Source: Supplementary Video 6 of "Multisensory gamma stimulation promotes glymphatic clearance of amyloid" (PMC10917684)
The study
The authors expose Alzheimer's model mice (5XFAD) to flickering light and sound and study fluid movement, blood vessels, glia and amyloid in the brain. They also study vasoactive intestinal peptide (VIP), a neuropeptide, and built a fluorescent sensor for it.

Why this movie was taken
It is part of testing the sensor in culture before its use in mice. Cultured mouse neurons express the sensor (green), made by inserting a circularly permuted GFP into the VIP receptor VPAC1; it is designed so that ligand binding lowers its fluorescence. The movie opens with a text card saying that VIP agonist is added at about 17500 ms and that reduced fluorescence signifies sensor activation. The published caption says agonist in one sentence and antagonist in another; the card says agonist. Single green channel, probably wide-field fluorescence. A clock in ms is printed at upper left; the last frame reads 94000 ms. Scale bar 50 µm. The frame interval is not stated.

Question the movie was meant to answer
Does the green fluorescence of the neuron change after the agonist is added, and if so when, where and in which direction?

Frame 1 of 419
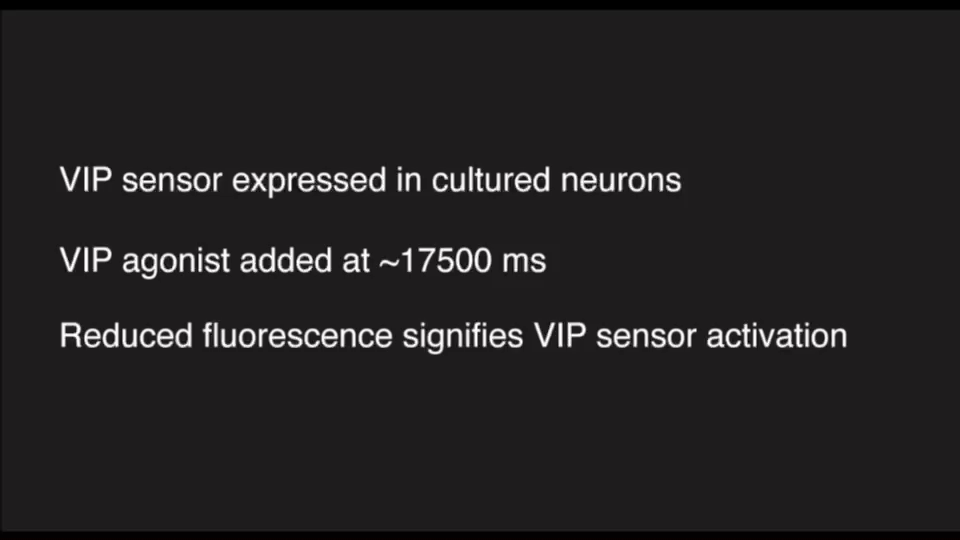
The system is a cultured mouse neuron made to carry an engineered receptor, VPAC1 with a circularly permuted GFP built into it. VPAC1 is a class B G-protein-coupled receptor. In native cells, VIP, released by certain interneurons among others, docks its helical C-terminal part on the receptor's extracellular domain while its N-terminus enters the transmembrane bundle. The helices then shift, with a large outward movement of the sixth, and the receptor typically engages Gs and raises cAMP. In the sensor, that rearrangement should strain the inserted GFP and change the surroundings of its chromophore, so that binding dims it. Only receptor at the plasma membrane can meet a peptide in the bath; copies still in the ER or Golgi would probably stay bright.

The experiment asks whether agonist, due at about 17500 ms, lowers sensor fluorescence on soma and neurites. A real response should begin after addition and spread as ligand arrives, whereas bleaching would already be under way beforehand and focus drift would blur structures.

No neuron is visible yet: this frame is the title card, which names an agonist and equates dimming with activation. The sensor's resting state, presumably ligand-free and bright, therefore remains to be seen.

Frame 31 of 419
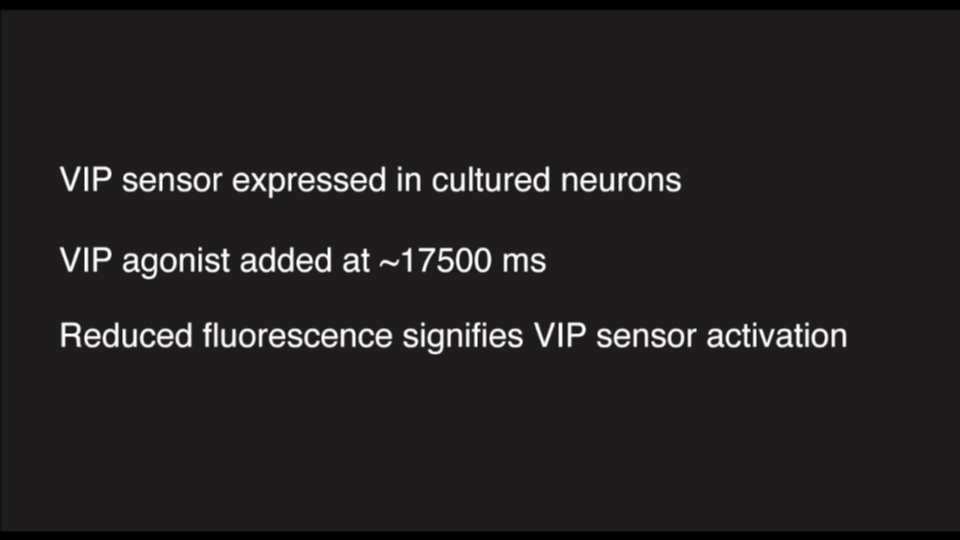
The neuron has still not come into view: the title card stays up unchanged through this interval, so nothing can yet be said about the sensor's resting brightness, its distribution over soma and neurites, or any response. No experimental time has been shown passing either, since the millisecond clock has not appeared, and these frames should not be counted as a pre-agonist baseline.

That baseline is what the system must supply next. Before about 17500 ms the receptor should be mostly ligand-free, so sensor fluorescence ought to hold steady apart from any slow bleaching. If the culture's own neurons release VIP, some receptors could already be occupied and dimmed, which would shrink the drop that added agonist can produce; that is a guess these frames cannot test.

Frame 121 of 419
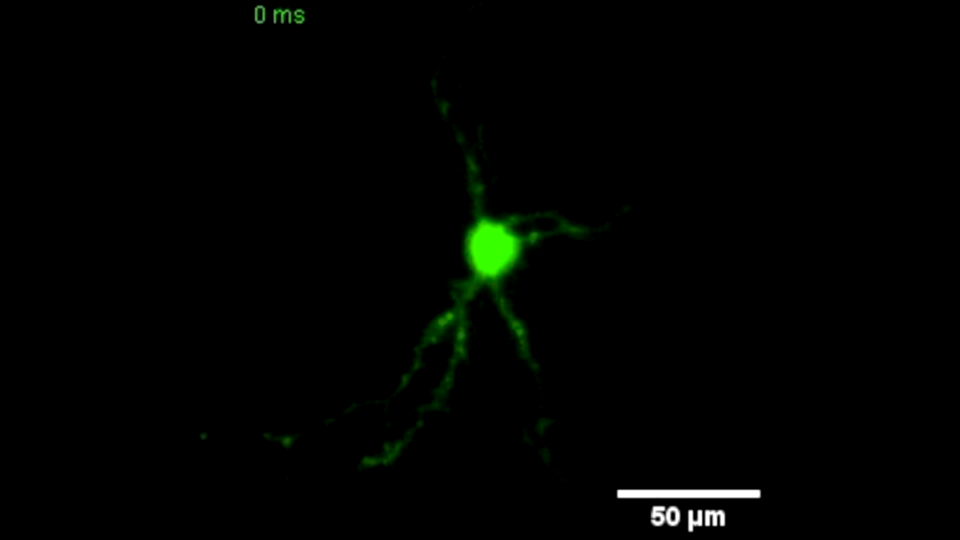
The neuron now shows its resting state at 0 ms, before agonist: sensor is present in the soma and has travelled out along several branching neurites, some reaching roughly 100 µm. Transport from the soma, where most membrane protein is made, has therefore delivered receptor well into the arbor, and its glow fits a largely ligand-free population, though one frame cannot establish occupancy.

The soma is far brighter than the neurites, probably because its thickness adds up membrane above and below together with sensor still in the ER and Golgi. Its centre looks uniformly saturated, so a modest drop there could go unseen. The thin neurites, with more surface per volume and unsaturated signal, should report binding more faithfully. Their beaded brightness may reflect local swellings, receptor clusters or transport vesicles, and the isolated spots beyond probably lie on branches too dim to see. Whether this baseline is stable remains to be shown.

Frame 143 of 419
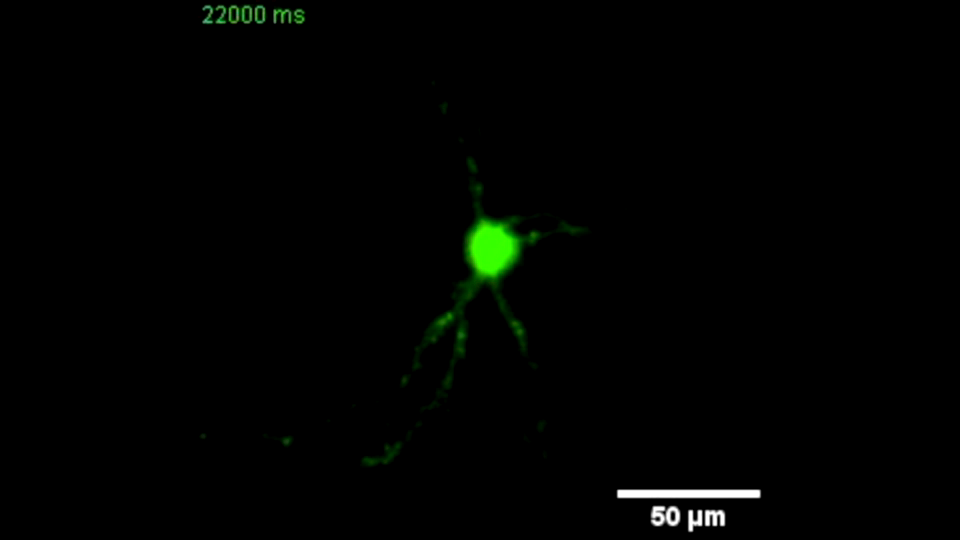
The neuron dims everywhere once agonist is due, but the pattern does not yet look like receptor binding. After fading only slightly for 17 s, every neurite steps down at 18000 ms, the first second after the stated addition, and by 22000 ms the neurites have lost about a third of their displayed signal. The soma rim and the brightest beads lose about 15%.

In absolute terms these losses are about equal, so the contrast between bright and dim parts stays within about 5% of its starting value. Ligand-bound sensor should dim in proportion to the sensor present, costing bright parts most. An equal loss everywhere suggests instead that a diffuse glow over the cell weakened, probably stray light, fluorescent medium or out-of-focus light disturbed as the drop went in. Near and distal neurites step down within the same second, with no wave spreading along the arbor.

The faintest distal branches have probably not retracted; they drop below the display floor while beads on the same paths stay in place. A small true response could lie beneath the shared loss, and the soma's saturated core could hide one.

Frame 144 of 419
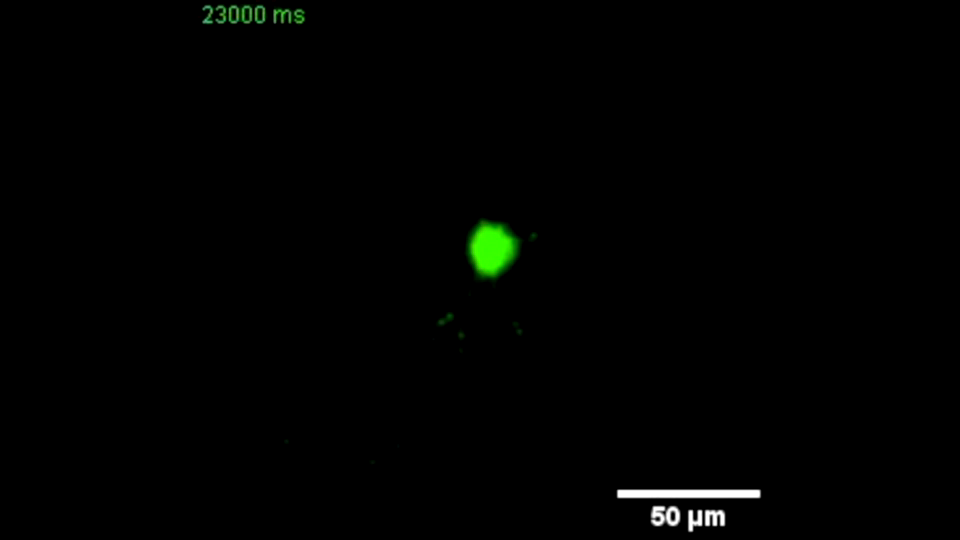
The whole neuron darkens in a single second, between 22000 and 23000 ms, in a step too abrupt and too uniform to read as agonist binding. The neurites lose almost all their displayed signal on every side of the soma, after losing only about a third over the previous 5 s, and the soma's saturated area shrinks by about a quarter.

The soma rim again loses about the same absolute amount in its bright and its dim parts, so its internal contrast is unchanged. Sensor switching to its ligand-bound state would cut that contrast in proportion, so a sudden fall in background or stray light across the field, probably during the addition, explains this better. A pH change that dimmed the GFP should also act in proportion to sensor.

The neurites have not retracted, since their brightest beads remain in place and sharp, which also argues against a large focus jump. Their apparent disappearance comes from the rest of the arbor falling below the display floor. Whether this loss lasts, one frame cannot tell.

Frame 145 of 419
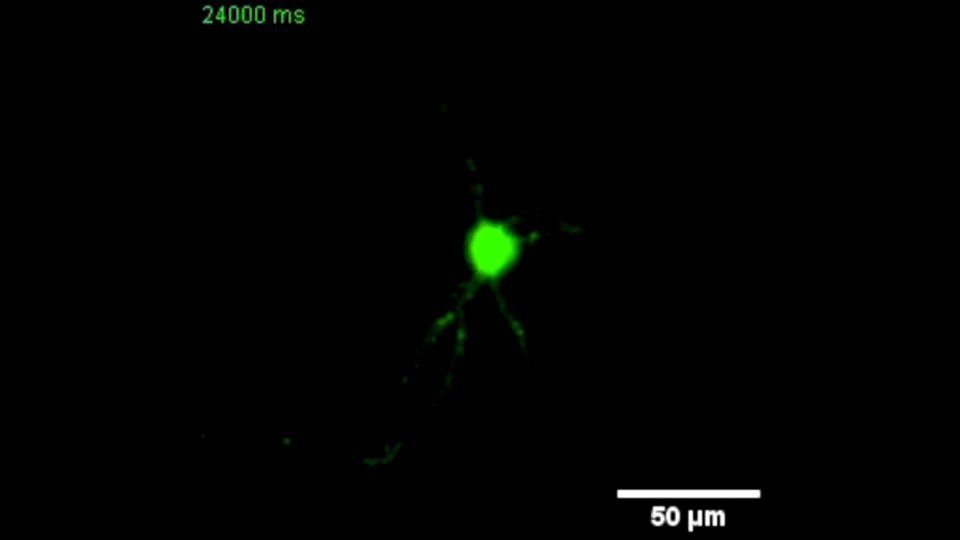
The neuron's arbor regains part of its fluorescence within a second, so the fall at 23000 ms was a momentary disturbance rather than agonist occupying VPAC1. Neurites on every side of the soma and the soma's rim brighten together, along the same paths and with the same beads, confirming that the processes never retracted. The recovery is incomplete: neurites reach about 40% of their pre-addition display level, still below 22000 ms.

Agonist leaving the receptor is an unlikely cause, because VIP binds VPAC1 with nanomolar affinity (PMC3499705) and the bath should still hold ligand. Delivery of fresh receptor would also be too slow. The contrast between bright and dim parts of the soma rim and neurites is again close to its resting value, so the sensor's own light has probably changed little so far, and what remains missing is mostly a shared background. Disturbed medium or stray light during addition would fit. Activation now needs a lasting loss that scales with local sensor.

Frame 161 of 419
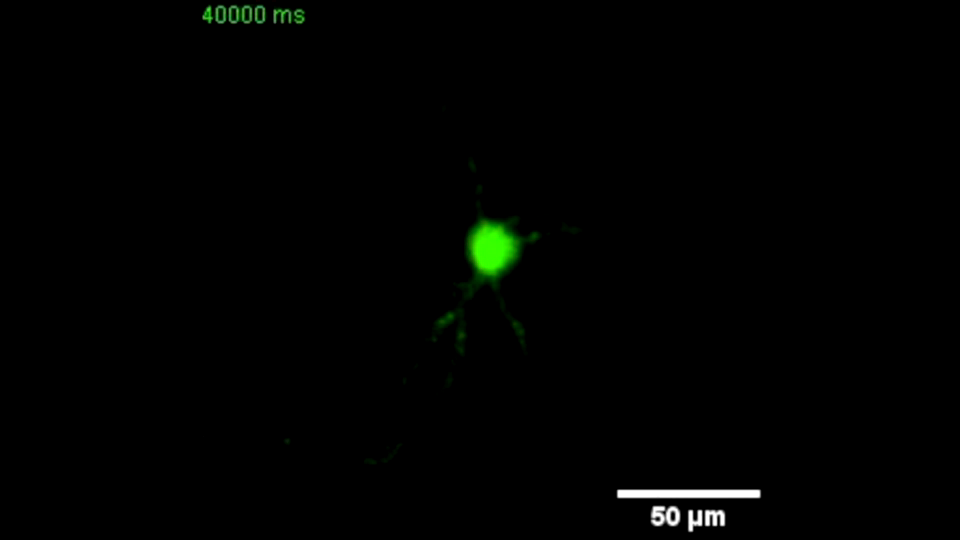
The neuron now gives the first dimming that behaves like its sensor being switched down by agonist. Neurites first keep brightening to 29000-31000 ms, when fine distal branches reappear at about 60% of the pre-addition level, as the shared glow partly returns. They then fade together to about 20% by 40000 ms.

This fade differs from the earlier losses because brighter parts lose more: contrast falls by about 17% along the soma rim and by about a quarter to 30% along the neurites, compared with before addition. That is what progressive occupancy of VPAC1 sensor would do, though the shared glow also weakens again and exaggerates the loss in thin branches. The proportional fall starts roughly 10-12 s after the stated addition. A related PAC1-based sensor responds with a time constant near 1 s to abundant peptide, but more slowly when peptide must diffuse through the well (PMC11326774), so slow mixing probably sets this delay.

The soma participates, its saturated area shrinking by more than a third. Beads stay in place, so the arbor is not retracting. Ordinary bleaching fits poorly, since contrast barely changed during the first 28 s of imaging, but a lamp change remains possible.

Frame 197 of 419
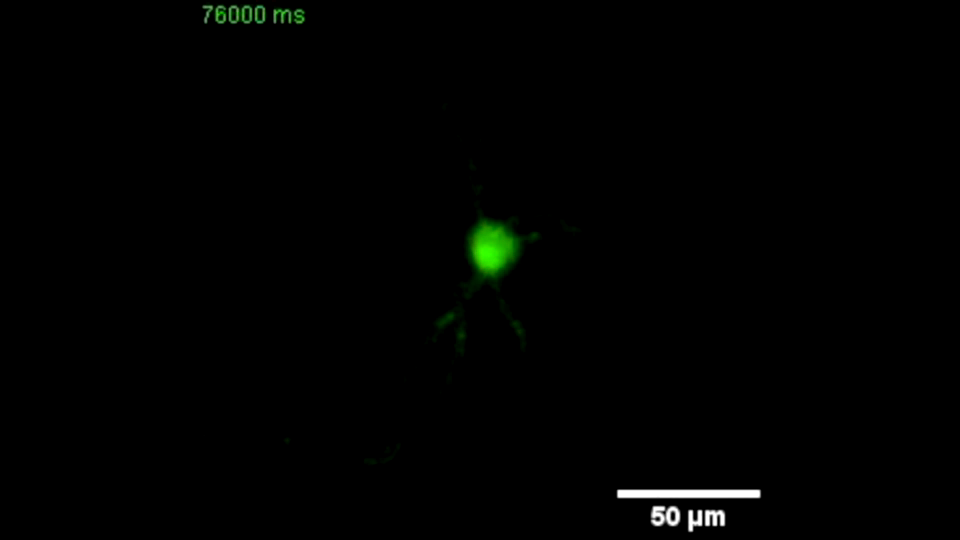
The neuron's sensor goes on dimming in both compartments, as lasting agonist occupancy predicts, although the neurites seem to stop. Their displayed signal bottoms out at about 56000-58000 ms and then rises a little, with beads and branches in place. Contrast between bright and dim parts nevertheless keeps falling, from about 0.83 to 0.58 of its starting value on the soma rim and from about 0.7 to 0.55 along the neurites. The small rise therefore probably reflects the shared glow returning, rather than ligand leaving or surface sensor reaching equilibrium.

The fall is slowing, with a time constant of roughly half a minute, as expected if remaining free sensor is progressively occupied. The soma's saturated area shrinks from about 90 to 11 µm², exposing an uneven interior, brightest on the side where the lower neurites emerge. That region is probably sensor in the ER and Golgi beside a dimmer nucleus, although no marker identifies either, and bath peptide should not reach it.

No new puncta appear, so internalisation is unsupported. The sustained, proportional loss supports activation without proving it, because no vehicle control is shown.

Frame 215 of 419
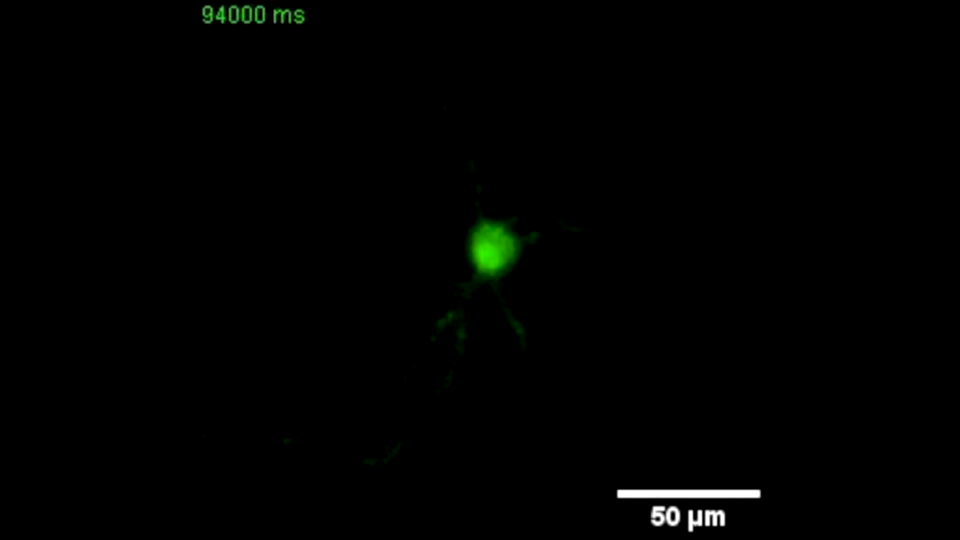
The neuron's sensor stays dim from 76000 to 94000 ms, as VPAC1 held by peptide still in the bath would. The neurites drift slightly up until about 87000 ms and back down, with no recovery towards the pre-agonist level. Beneath these changes, contrast falls only a little further, to about 0.55 of its starting value on the soma rim and just under 0.5 along the neurites, so binding may be approaching its limit without having reached it.

The soma fades by about a tenth more, its brightest zone still on the side where the lower neurites emerge. Soma and neurites are therefore both still declining slowly, and bleaching could contribute. No new puncta appear. A related PAC1-based sensor also showed no internalisation during more than 90 min with its peptide (PMC11326774), so receptor engineered this way may stay at the surface.

Overall, displayed fluorescence steps down at the stated addition, but the loss that scales with local sensor begins near 28000-30000 ms and continues in both compartments. Without washout, antagonist or vehicle, reversibility and ligand specificity remain untested here.

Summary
The cultured neuron carries VPAC1 with circularly permuted GFP inserted, so ligand binding outside the cell should shift the receptor's helices, alter the chromophore's surroundings and lower fluorescence. At 0 ms sensor fills the soma and reaches roughly 100 µm along branching, beaded neurites, and it fades only slightly until 17000 ms. At 18000 ms, just after the stated addition, the whole cell begins to dim. It nearly loses its neurites at 23000 ms, and recovers to about 60% of the neurites' starting display level by 29000-31000 ms. These changes take about the same absolute amount from bright and dim parts, so they are probably a disturbed background during addition, not sensor switching. From about 28000-30000 ms a second loss begins that scales with local sensor, in neurites and soma rim together, with a time constant of 30-40 s. Neurites seem to level off between 52000 and 90000 ms only because the background partly returns. The clock runs on to 298200 ms: neurites sink to the display floor by about 140000-150000 ms, while the soma settles from about 160000 ms and then holds. Beads keep their places, so sensor dims while the arbor stays. Progressive agonist occupancy of VPAC1 is the likeliest cause of the lasting loss.

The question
Yes: fluorescence falls after the addition, in soma and neurites, and does not return by 298200 ms. Displayed dimming begins at 18000 ms (frame 139), but the dip at 23000 ms (frame 144) and rebound at 24000 ms (frame 145) are poor evidence of binding. Loss proportional to sensor starts about 10-12 s after the stated addition. Relative to baseline, contrast on the soma rim is near 0.83 at 40000 ms (frame 161), 0.54 at 94000 ms (frame 215) and 0.44 after about 160000 ms (frame 281 onward). Steady bleaching fits poorly, because this measure barely changed for the first 28 s and again over the last two minutes; a lamp or exposure change remains possible. Without vehicle, antagonist or washout the movie cannot prove VPAC1 activation.

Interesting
Two kinds of dimming overlap, one shared equally by all parts and one proportional to sensor. Reading any drop after addition as activation would date the response about 10 s too early and exaggerate it in thin neurites; confidence is moderate, because the display clips and may not be linear. Raw images with a cell-free background region and a vehicle addition would decide.

The soma stops fading with well under half its contrast lost to view remaining, unevenly bright where the lower neurites emerge. This could be sensor held in the ER and Golgi, which bath peptide cannot reach, or bound surface sensor that is dim rather than dark; confidence is low to moderate. An early PAC1-based sensor was also partly retained inside cells (PMC11326774). A surface-only tag with ER and Golgi markers would separate these.

The proportional loss is slow, and no new puncta appear in the soma. A related PAC1-based sensor switches in about 1 s with abundant peptide and did not internalise over 90 min (PMC11326774), so slow peptide mixing and a receptor that stays at the surface are plausible; confidence is low. Fast perfusion with a tracer dye would time arrival, and surface labelling beside wild-type VPAC1 would measure internalisation.

